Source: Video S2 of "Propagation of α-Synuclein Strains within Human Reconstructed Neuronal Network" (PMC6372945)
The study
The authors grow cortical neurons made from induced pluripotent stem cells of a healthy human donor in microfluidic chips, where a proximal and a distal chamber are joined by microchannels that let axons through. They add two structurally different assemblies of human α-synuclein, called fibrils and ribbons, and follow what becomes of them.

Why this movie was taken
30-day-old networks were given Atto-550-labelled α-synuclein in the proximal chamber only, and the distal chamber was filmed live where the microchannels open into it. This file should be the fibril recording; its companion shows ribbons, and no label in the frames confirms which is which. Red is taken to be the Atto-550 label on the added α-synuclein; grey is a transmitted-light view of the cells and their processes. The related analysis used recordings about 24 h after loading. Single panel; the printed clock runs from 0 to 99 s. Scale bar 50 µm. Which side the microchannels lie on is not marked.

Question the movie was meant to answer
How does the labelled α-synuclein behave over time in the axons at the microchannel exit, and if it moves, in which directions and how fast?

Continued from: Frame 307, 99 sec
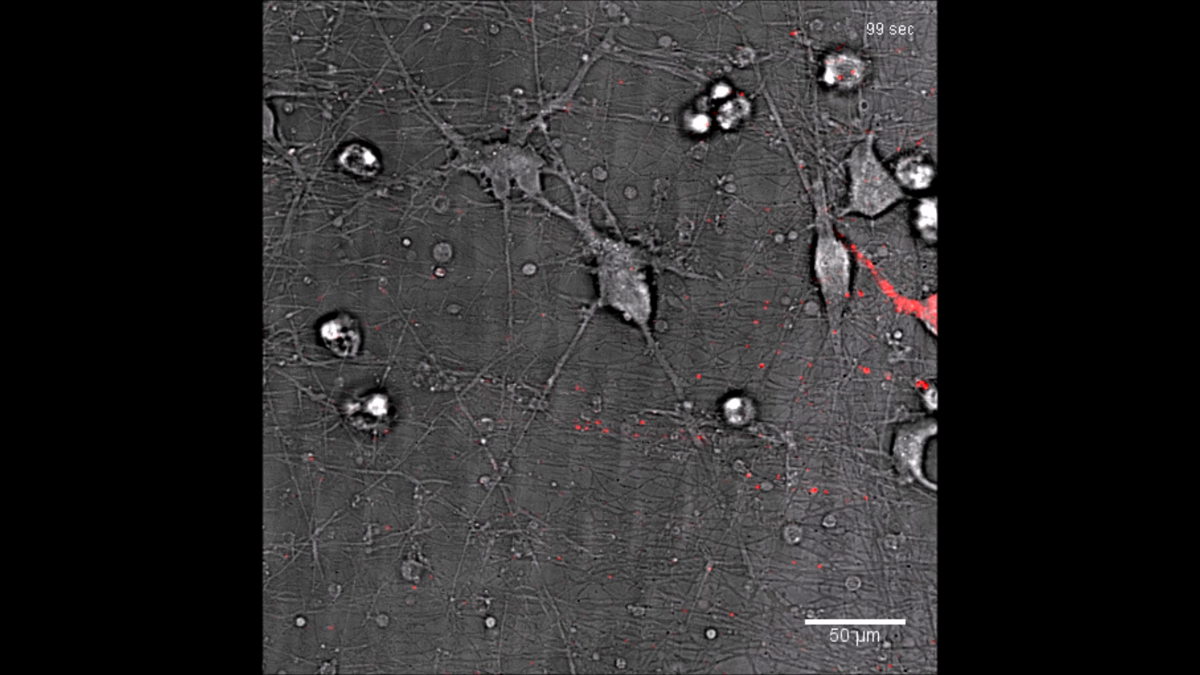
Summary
Axons in this distal mat carry α-synuclein assemblies as discrete cargoes, most of which are parked at any moment; about one tracked punctum in nine is moving. At 0 s Atto-550 puncta already lie along the neurites, although assemblies were added only proximally, so axons probably delivered them. From the first seconds to the last, cargo moves both ways along the parallel neurites. More of the moving puncta at any time lead away from the spindle-shaped neuron's side, mostly at 1–3 µm/s with pauses; one covers nearly 200 µm in 99 s. Opposite runs occur throughout and are often much faster, at 5–9 µm/s over tens of micrometres, so the summed distance is about equal in the two directions. This fits microtubule motors pulling membrane organelles, though neither motor nor compartment is labelled. Parking is reversible: a punctum parked for some 20 s restarts at 53 s, and puncta in the central bundle set off at about 57–65 s. Conversely, a cargo moving at 7 µm/s enters that bundle and stops among its parked puncta at 81 s. One cell's process remains heavily labelled.

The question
The movie answers the question largely. Most of the labelled α-synuclein sits still: of about 215 puncta followed for at least 60 s, some 63% stayed within 3 µm and 17% ranged 8 µm or more, a sample that favours slow puncta. The rest moves in both directions, at typically 1–3 µm/s away from the spindle neuron's side and from about 1 to 9 µm/s toward it. About 38% of moving time toward that side was above 3.5 µm/s, against 7% in the other direction. The long runs at 0–18, 38–56 and 57–81 s show fast counter transport, the full-length low-mat run shows the slower direction, and 53–57 s shows a restart. Because the channel side and axon polarity are unmarked, neither direction can be called anterograde or retrograde. Crossing puncta, faint cargo and one image every 0.65 s limit precision. Nothing in the frames confirms that these are fibrils rather than ribbons.

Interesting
Direction and speed: fast runs are common and mostly go one way, about four to one. Human-neuron dynein has been measured at 0.3–5.0 µm/s (PMC10896695), and APP carriers at 2–10 µm/s (PMC5406469), so the fast side may be kinesin-driven and small. A few equally fast runs go the other way, and the companion recording has fast runs both ways. The asymmetry is well supported, the motors are a guess. Marking axon polarity, motor inhibition and organelle markers would test it.

One heavily loaded cell: a single process is almost filled with label while its neighbours hold mostly puncta, and one punctum creeps into its narrow end during the first half-minute. The cell might send an axon into the proximal chamber and import much label, have received it from other axons, or be damaged and leaky. The loading is clear, its cause unknown. Tracing the whole cell, a viability dye and lysosome staining would help.

Parking sites: the central-bundle row both releases cargo and captures it. Shared tethers, synaptic sites or swellings could explain it; for puncta that never move, binding outside is possible, since fibrils stick strongly to neuronal membranes in mouse cultures (PMC9118757). Confidence is good that one cargo stopped there, low for why. Synaptic and lysosomal markers, external quenching and longer recordings would test it.

